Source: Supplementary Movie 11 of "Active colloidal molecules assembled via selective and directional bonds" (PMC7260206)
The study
The authors mix micrometre-sized particles in water between two transparent conducting (ITO-coated) glass plates about 50 µm apart, apply an alternating (AC) electric field across the gap, and film how the particles interact and move. Some experiments replace synthetic particles with living cells.

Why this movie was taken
It belongs to the tests with living cells. Yeast cells (species and strain not stated; roughly spherical, 3-5 µm across) take the place of the large synthetic sphere and are mixed with plain 1-µm dielectric (polymer) spheres in deionised water. Particles settle on the bottom plate and are viewed on an inverted optical microscope, so the field is perpendicular to the image. No fluorescent marker is used; the image is greyscale. The large round objects are yeast; the small ones are the spheres. Field frequency 2,000 Hz; voltage for this movie not stated (5-15 V peak-to-peak across the study). A text card opens the file; a corner label reports the field state ("Field On" in the last frame). Captured and played at 24 frames per second. No clock or scale bar in the frames seen.

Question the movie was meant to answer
How do yeast cells and 1-µm spheres behave, alone and relative to each other, under the AC field?

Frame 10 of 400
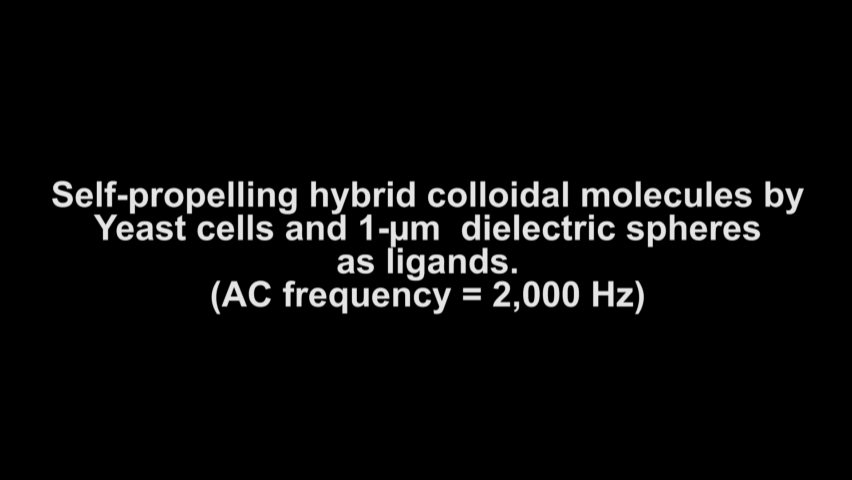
The system pairs yeast, as large central particles, with 1-µm polymer spheres in deionised water, and no cell is in view yet. Yeast have no flagella and do not crawl, so any directed travel beyond Brownian jiggle or drift would have to come from the field and the fluid around them. Each cell is a conductive cytoplasm inside a thin insulating plasma membrane, wrapped in a porous, usually negatively charged wall of glucan and mannoprotein. At 2,000 Hz the membrane should largely screen the cytoplasm, so the cell's response probably depends mostly on its wall, surface ions and membrane.

The field should induce dipoles standing upright in cells and spheres. Such dipoles repel side by side but can attract when a small sphere sits lower beside a larger cell. Ion-driven flow along the electrode can also pull or push neighbours. Spheres bound unevenly around a cell could unbalance that flow and propel the whole cluster.

The opening card calls the spheres "ligands" and the clusters "self-propelling"; that is the authors' claim, still to be tested by the images. The file lasts about 17 seconds, far too short for budding or growth to explain movement. Cell viability and the starting arrangement cannot be judged yet.

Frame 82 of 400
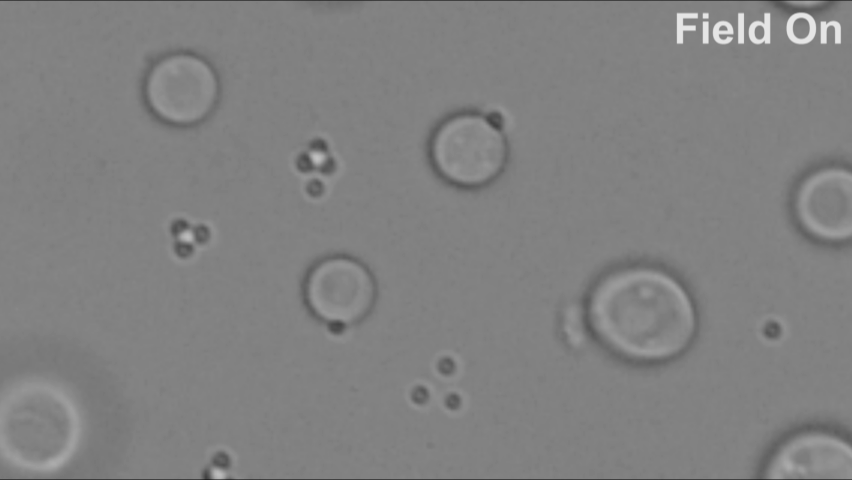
With the field on, two yeast cells have each become a lopsided pair, carrying a single 1-µm sphere at one point on the wall, while several neighbouring cells carry none. Each bound sphere overlaps the cell's outline, as if tucked below its widest part. That fits upright dipoles attracting when the small partner sits lower, though sticking to the wall before the field came on is not excluded.

The cells stay well apart, as side-by-side repulsion would predict, but they are also sparse. Among the spheres alone, compact groups of three surround a bright centre, probably a fourth sphere lifted above them, while another trio stays separated, perhaps by in-plane repulsion.

The cells' outlines look intact, and the largest, oval cell shows internal granules; neither proves viability. One sphere on one side supplies the asymmetry needed to unbalance the flow, but this first view cannot show propulsion.

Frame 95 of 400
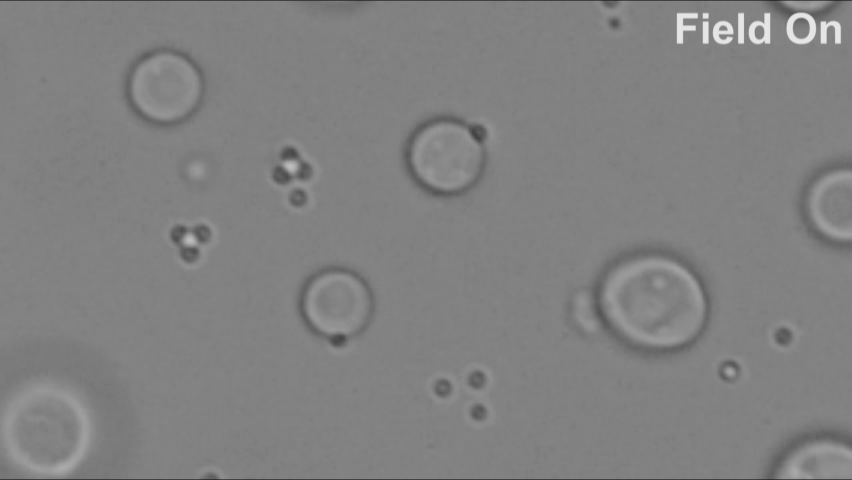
Both yeast-sphere pairs hold together while moving, so attraction or adhesion at the wall withstands the drag, but the motion is not yet clear self-propulsion. The upper pair travels a little over a micrometre in about half a second, cell first with its sphere roughly behind; the lower pair moves about half as far, toward its sphere. Propulsion by the same sphere-driven flow should give one consistent polarity, unless differences between the cell walls reverse it.

The nearby bare cell also shifts, steadily and by more than I would expect from Brownian motion. Neighbours head different ways, ruling out one uniform drift; mutual repulsion or local electrode flow probably contributes.

The loose trio of spheres travels together without dispersing, so repulsion alone, as I suggested earlier, is not enough: an attraction, perhaps flow-driven, probably balances it. Beside the oval cell, a single sphere comes into focus, probably settling toward the plate, without binding.

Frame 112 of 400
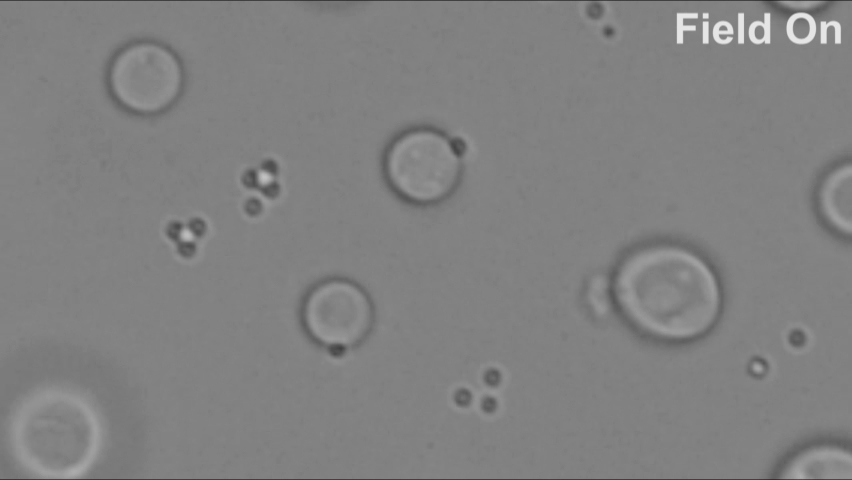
The upper yeast-sphere pair now looks more like a propelled unit: over about 0.7 s it travels steadily for a little over a micrometre, cell first, while its sphere swings slightly around to trail more directly behind. An off-centre sphere would probably unbalance the electrode flow in this way. The oval cell also leads, with an out-of-focus attachment on its trailing side, possibly spheres held high on the wall.

Two observations argue against a simple rule. The lower pair creeps only about half a micrometre toward its sphere, and the upper bare cell, with no sphere visible, travels as far as the upper pair. Local flow, repulsion or uneven wall charge may therefore contribute.

Among the spheres, the compact cluster carrying one extra sphere moves about 1.5 µm, while its more symmetrical neighbour barely shifts, suggesting that asymmetry matters. The loose trio fluctuates but ends tighter, consistent with balanced attraction and repulsion. The single sphere near the oval cell moves away without binding.

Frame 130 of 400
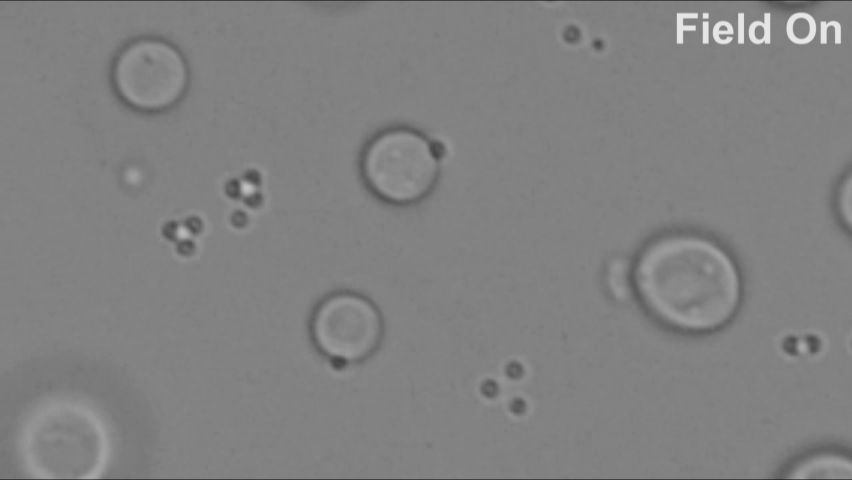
Spheres are assembling stepwise: near the oval cell, a single sphere closes on its bright-centred neighbour over about half a second, then they snap into a touching pair with a bright spot between them. The neighbour was probably already two spheres stacked along the field, so the lifted one now bridges two below. That supports the reading of the compact clusters as three spheres under a fourth, although overlapping diffraction could mimic the bright spot.

The upper yeast-sphere pair keeps moving cell first for another micrometre or so, and the oval cell again leads its attachment by a similar distance. The upper bare cell now shifts only about 0.3 µm, weakening my earlier argument that bare cells travel as far. The lower pair remains the exception, moving nearly a micrometre roughly sphere first, so polarity still differs between cells.

The sphere cluster with an extra member moves about 1 µm while its symmetrical neighbour barely shifts. The loose trio drifts and loosens again, so its tightening was only fluctuation.

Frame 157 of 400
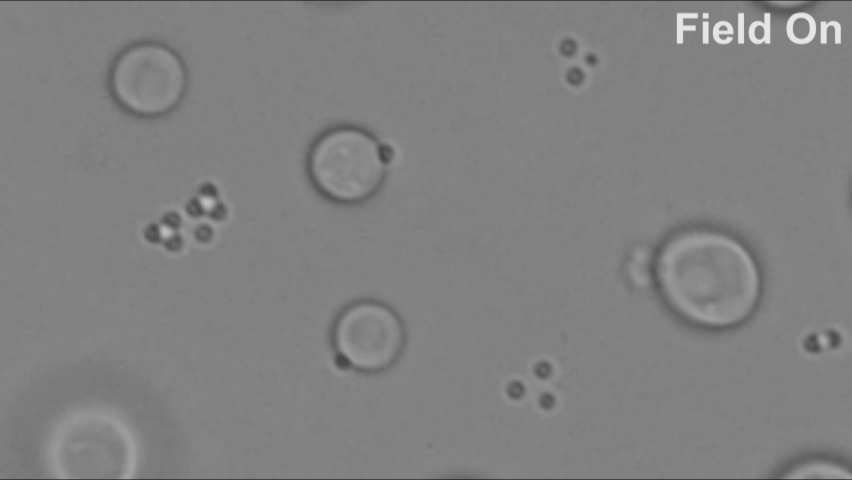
The upper yeast-sphere pair now gives the strongest evidence of self-propulsion: it glides cell first for nearly 3 µm in just over a second, its sphere trailing throughout, while the bare cell beside it shifts only about 0.3 µm. The lower pair is changing over rather than running: it slides about 1.2 µm almost at right angles to its sphere-to-cell axis while its sphere swings about 30° around the wall. Its sphere-first motion has ended, but a cell-first run has not begun. In synthetic dimers the propulsion direction depends on field frequency [PMC8928473], so a fixed cell-first rule cannot be assumed.

The oval cell, loose trio, bridged spheres and an out-of-focus cell with no visible sphere all move 1-1.5 µm in nearly the lower pair's direction, so local flow could carry it. The upper pair runs against that trend, but the nearby sphere cluster with an extra member travels about 2 µm within 20° of its heading, so part of its motion could be shared.

That cluster closes on its symmetrical neighbour, which moves ahead of it, probably pushed by repulsion or flow. A newly arrived sphere joins another sphere and a body about half as wide, perhaps a smaller particle or a sphere at another height, as a loose trio without contact.

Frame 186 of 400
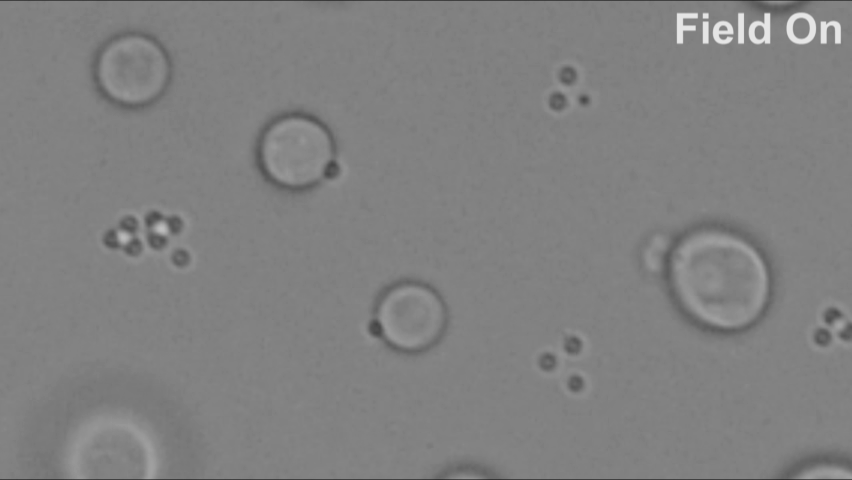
Both yeast-sphere pairs now behave as self-propelled units heading in roughly opposite directions, as a trailing sphere unbalancing the electrode flow would predict. In 1.2 s, the upper pair travels nearly 3 µm and the lower about 2.4 µm, about twice its previous distance and now within about 10° of its sphere-to-cell axis. In both, the cell leads while the sphere swings around its rim. Granules inside the upper cell turn about 40° with the sphere, so the whole cell probably rotates with the sphere fixed to its wall. The shared cell-first polarity weakens my earlier idea that polarity differs between cells.

Background transport remains a caveat for both. The loose trio beside the lower pair moves about 2 µm in nearly the same direction, and the two compact clusters near the upper pair travel 2-3 µm within about 20-40° of its heading. The oval cell moves only about 0.6 µm, and the bare cell about 1 µm away from the approaching upper pair, perhaps through repulsion or local flow.

The bridged sphere pair gains a third partner around its bright centre, strengthening the three-under-one interpretation. The two clusters travel together without merging, while the extra sphere follows more loosely.

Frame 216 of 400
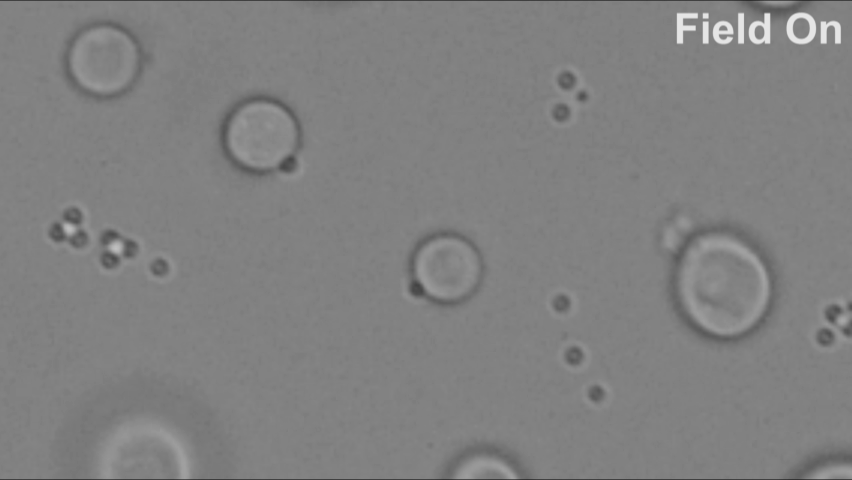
Both yeast-sphere pairs keep running cell first and farther apart, consistent with propulsion by a trailing sphere. In about 1.25 s the lower pair travels steadily for roughly 3 µm, its fastest run so far but about 30° off its sphere-to-cell axis, and the upper about 2 µm within about 10° of its axis. The upper cell's sphere swings around the rim as before. A neighbouring cell and the out-of-focus cell drift 1-1.5 µm in partly the same direction as the lower pair, so background flow may supply some of its motion.

The upper pair's surroundings also share its direction: the symmetrical sphere cluster covers nearly 3 µm within about 15° of its heading, and the bare cell about 1.6 µm nearly parallel to it. This run alone therefore cannot separate propulsion from shared flow. A faint spot lies at the bare cell's trailing rim, possibly a sphere arriving, so "bare" is uncertain.

The oval cell barely travels; its long axis, internal texture and attachment turn together by about a quarter of a right angle, so the attachment is held firmly and the cell itself rotates.

The loose trio opens into a bent chain, showing how weakly it is bound. The compact clusters keep their form but separate, the symmetrical one leading, so symmetry alone does not prevent transport.

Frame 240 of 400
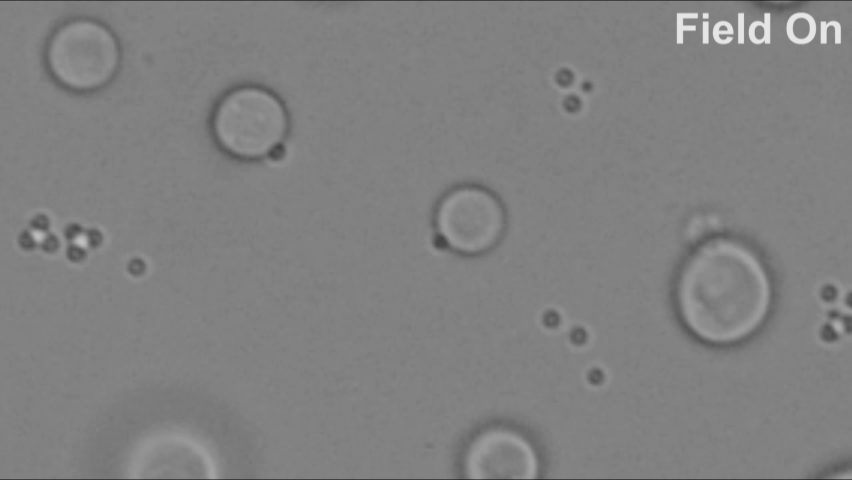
The lower yeast-sphere pair keeps running at its fastest pace, nearly 3 µm in 1 s, still about 30° off the line from sphere to cell, so its bound sphere alone does not account for its path. A neighbouring cell with no visible sphere moves about 1.6 µm roughly the same way, so local flow probably supplies part of the speed and bends the track.

The upper pair slows to about 1 µm, its sphere trailing directly behind without a net swing. The nearby bare cell, compact clusters and loose sphere all drift 1-2 µm sideways in this region, so flow could explain the pair's sideways component but not its other half. The faint spot I suspected was arriving on the bare cell stayed behind as it left, so that cell has no visible partner.

The oval cell turns again with its attachment but stays put, so asymmetry alone does not guarantee propulsion. In the loose chain, two spheres close rapidly without touching.

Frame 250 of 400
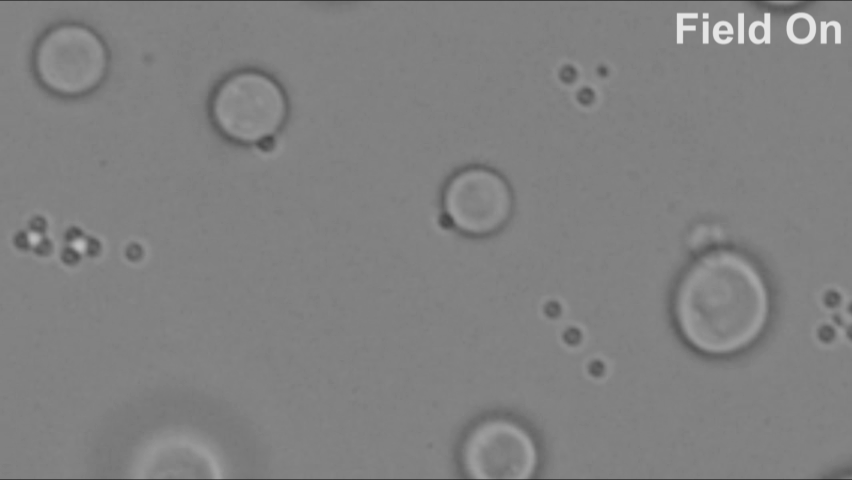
The yeast-sphere pairs are outrunning most of their surroundings, which favours propulsion by the bound sphere over passive carriage. In about 0.4 s the lower pair advances about 1 µm and the upper, speeding up again, about 0.8 µm, both steadily and cell first, while the sphere-free cell below the lower pair and most of the loose chain shift 0.5 µm or less. Both pairs run about 30° off their sphere-to-cell axes, bending toward each other's side. The weak drift of those neighbours could bend the tracks only partly, and a single free sphere moves as far as the upper pair, so local flow still matters.

The upper cell's sphere swings about 15-20° around the rim, ending more directly behind. The bare cell and compact clusters near it now move across or against its path, so the drift they shared with it earlier no longer explains its run.

The oval cell, which I had described as staying put, now travels about 0.6 µm with its attachment trailing, nearly opposite to the lower pair; one shared drift cannot explain both.

Near it, the multi-sphere cluster springs open: its bright centre vanishes from one frame to the next, probably as the lifted sphere drops or shifts. The bonds between spheres therefore look reversible, unlike the persistent yeast-sphere contacts.

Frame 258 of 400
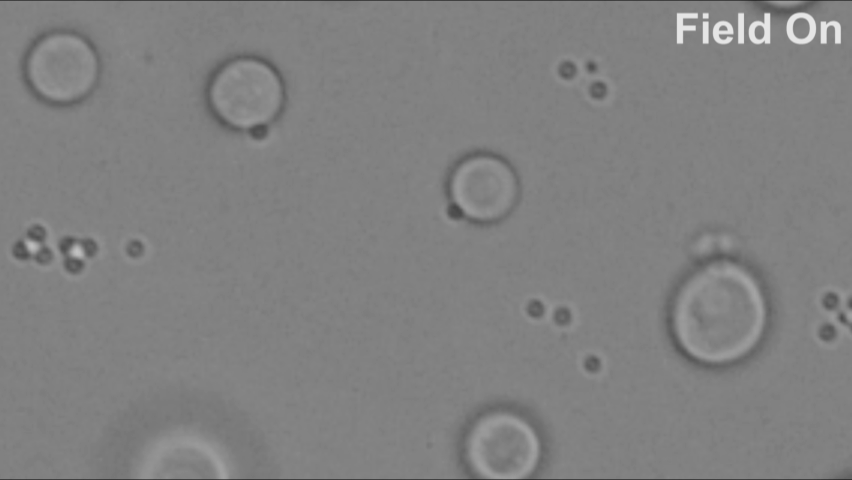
The two yeast-sphere pairs keep swimming cell first, each gaining roughly 0.8 µm in a third of a second, and their paths now fit their asymmetry better. The upper cell moves within about 10-15° of its sphere-to-cell axis as its sphere swings slightly further behind. The lower cell first veers off axis, then turns back toward it, so its earlier sideways veer was probably transient, from a neighbour or local flow.

A shared current looks less likely: the bare cell beside the upper pair shifts about 0.6 µm across and against its path, the compact clusters move back against it, and the oval cell again travels 0.5-0.7 µm opposite to both pairs, attachment trailing. That two-lobed attachment, probably two spheres held high on the wall, keeps its place as the cell turns.

The loose chain splits. Its middle sphere jumps about 1 µm toward one partner without touching it, leaving the third behind. One compact cluster rotates with its form intact, so its three-under-one packing seems far stiffer than the chain's contactless attraction.

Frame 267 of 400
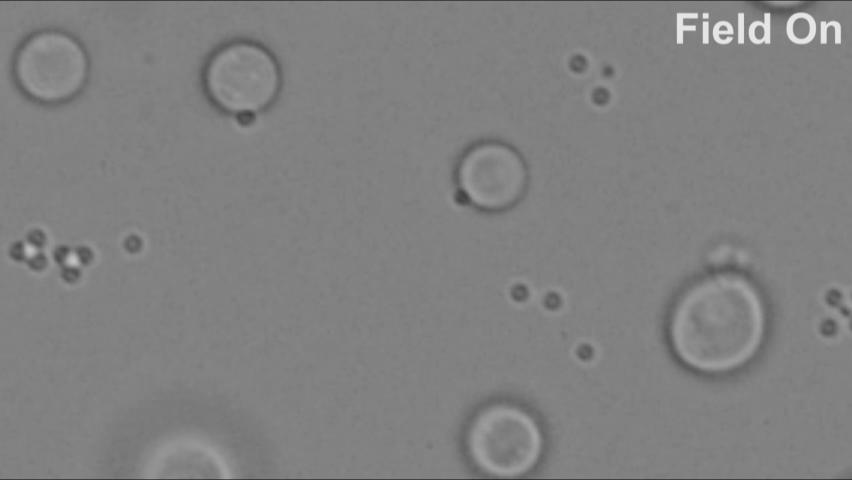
The two yeast-sphere pairs keep running cell first, about 0.8 µm in just under 0.4 s, and directions elsewhere still rule out one shared current: the compact sphere clusters drift about 0.4 µm nearly opposite to the upper pair, and the oval cell about 0.5 µm roughly opposite to both pairs. The upper cell's sphere swings about 15° around the wall while its path stays close to the sphere-to-cell axis, as expected if the sphere's position steers it. The lower pair holds its sphere fixed yet runs about 20° off axis, so my suggestion that its sideways veer was transient is weakened. Local flow or uneven wall charge could persistently bias it.

The bare cell slides about 0.5 µm away from the upper pair, probably through dipolar repulsion or electrode flow.

The chain had not split for good: its middle sphere returns midway between its partners, then drifts back toward the same one without touching. That suggests a weak attraction which Brownian motion can overcome.

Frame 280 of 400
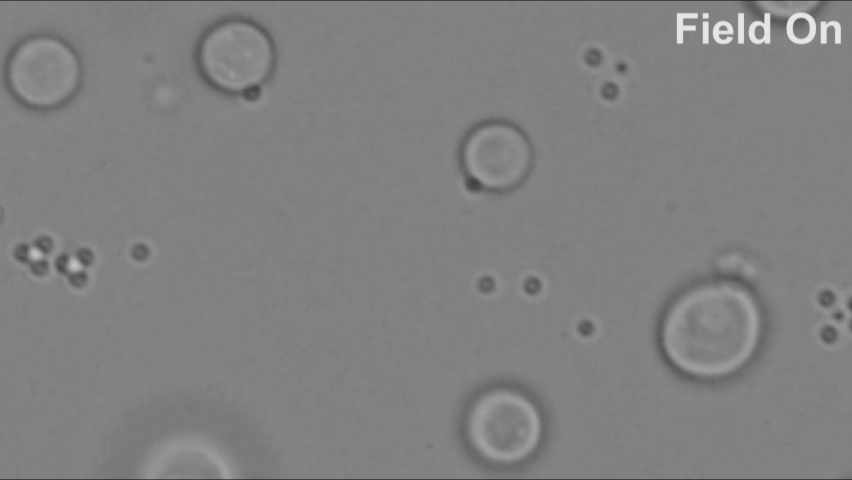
The upper yeast-sphere pair gives the cleaner case for propulsion steered by its bound sphere. In just over half a second it runs about 1.2 µm cell first, while the compact clusters and single sphere beyond it drift 0.3-0.5 µm roughly the other way. Its sphere swings nearly 20° around the rim, and the path stays within about 10° of the mean sphere-to-cell axis.

The lower pair moves nearly as far, about 1.1 µm, but still runs 25-40° off axis. The sphere-free cell below it advances about 0.7 µm in nearly the same direction, and the loose trio's outer sphere shifts about 1.2 µm the same way. Local electrode flow could therefore add to this pair's motion, but the trio's other two spheres move 1-2 µm well across its heading and the oval cell moves away from it, so no single local current explains the run. Its sphere also swings about 15°, bringing the axis closer to the path.

In the loose trio, the close pair tightens without touching, then springs apart to about 2.5 µm, probably through repulsion or Brownian motion. The oval cell turns about 15° with its attachment.

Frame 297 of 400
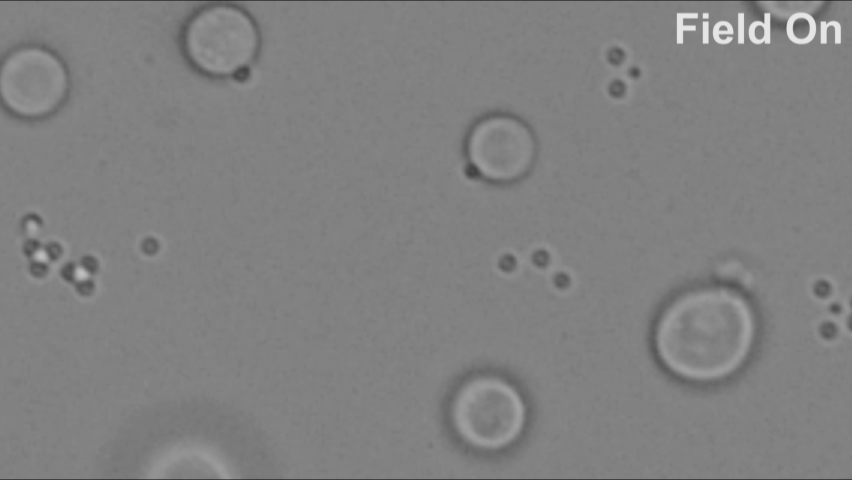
The upper yeast-sphere pair keeps propelling cell first, about 1.1 µm in 0.7 s and within about 15° of its axis. The lower pair nearly stalls, covering about 0.5 µm although its sphere stays bound. That sphere swings 20-25° around the rim and then partly back, so its position is not fixed, and a changing flow may be working against the pair's propulsion.

The sphere-free cell below now moves about 1.1 µm, roughly 80° away from the lower pair's path, so the shared flow I inferred last time was temporary or very local.

The loose trio contracts in two steps: the left and middle spheres close first, then the third catches up quickly. All three stop short of contact, which supports long-range attraction balanced by short-range repulsion, while the group travels about 1.7 µm toward the lower pair. A bright-centred unit, probably two stacked spheres, enters and closes on a compact cluster, which rotates without breaking up.

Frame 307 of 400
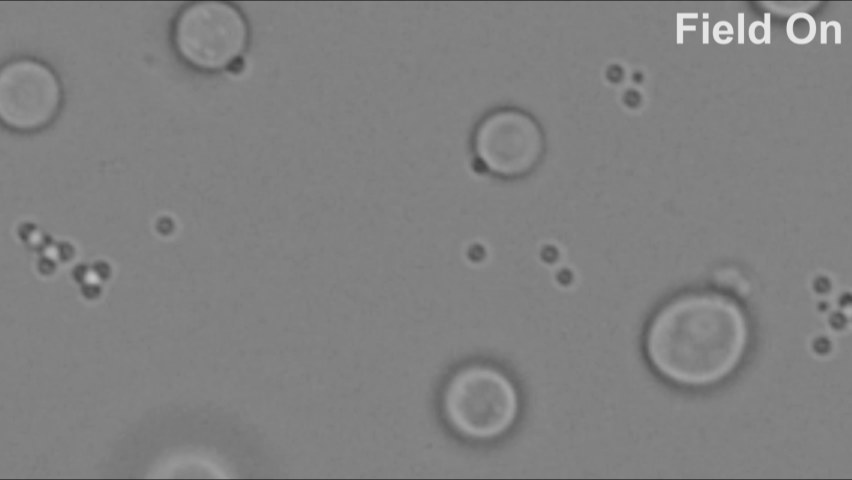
The lower yeast-sphere pair recovers from its stall, advancing about 0.5 µm in 0.4 s, cell first and within about 10° of its axis, with its sphere held still on the wall. The sphere-free cell below moves a similar distance nearly at right angles, so a flow shared with that cell cannot explain the run, though the two nearest loose spheres shift slightly the same way. The upper pair covers about 0.7 µm but roughly 30° off axis, while its sphere swings about 10° around the rim. Deviation from the axis is therefore not peculiar to one cell, and neighbours or local flow probably bend both tracks.

The loose trio breaks its left bond. That sphere retreats from about 1.8 to 4 µm from the middle one, fastest midway, while the other two tighten without touching. The attraction I inferred is evidently too weak to hold the trio together against Brownian motion or flow. By contrast, the bright-centred unit docks onto the compact cluster within a few frames and stays attached, probably bridged by its lifted sphere.

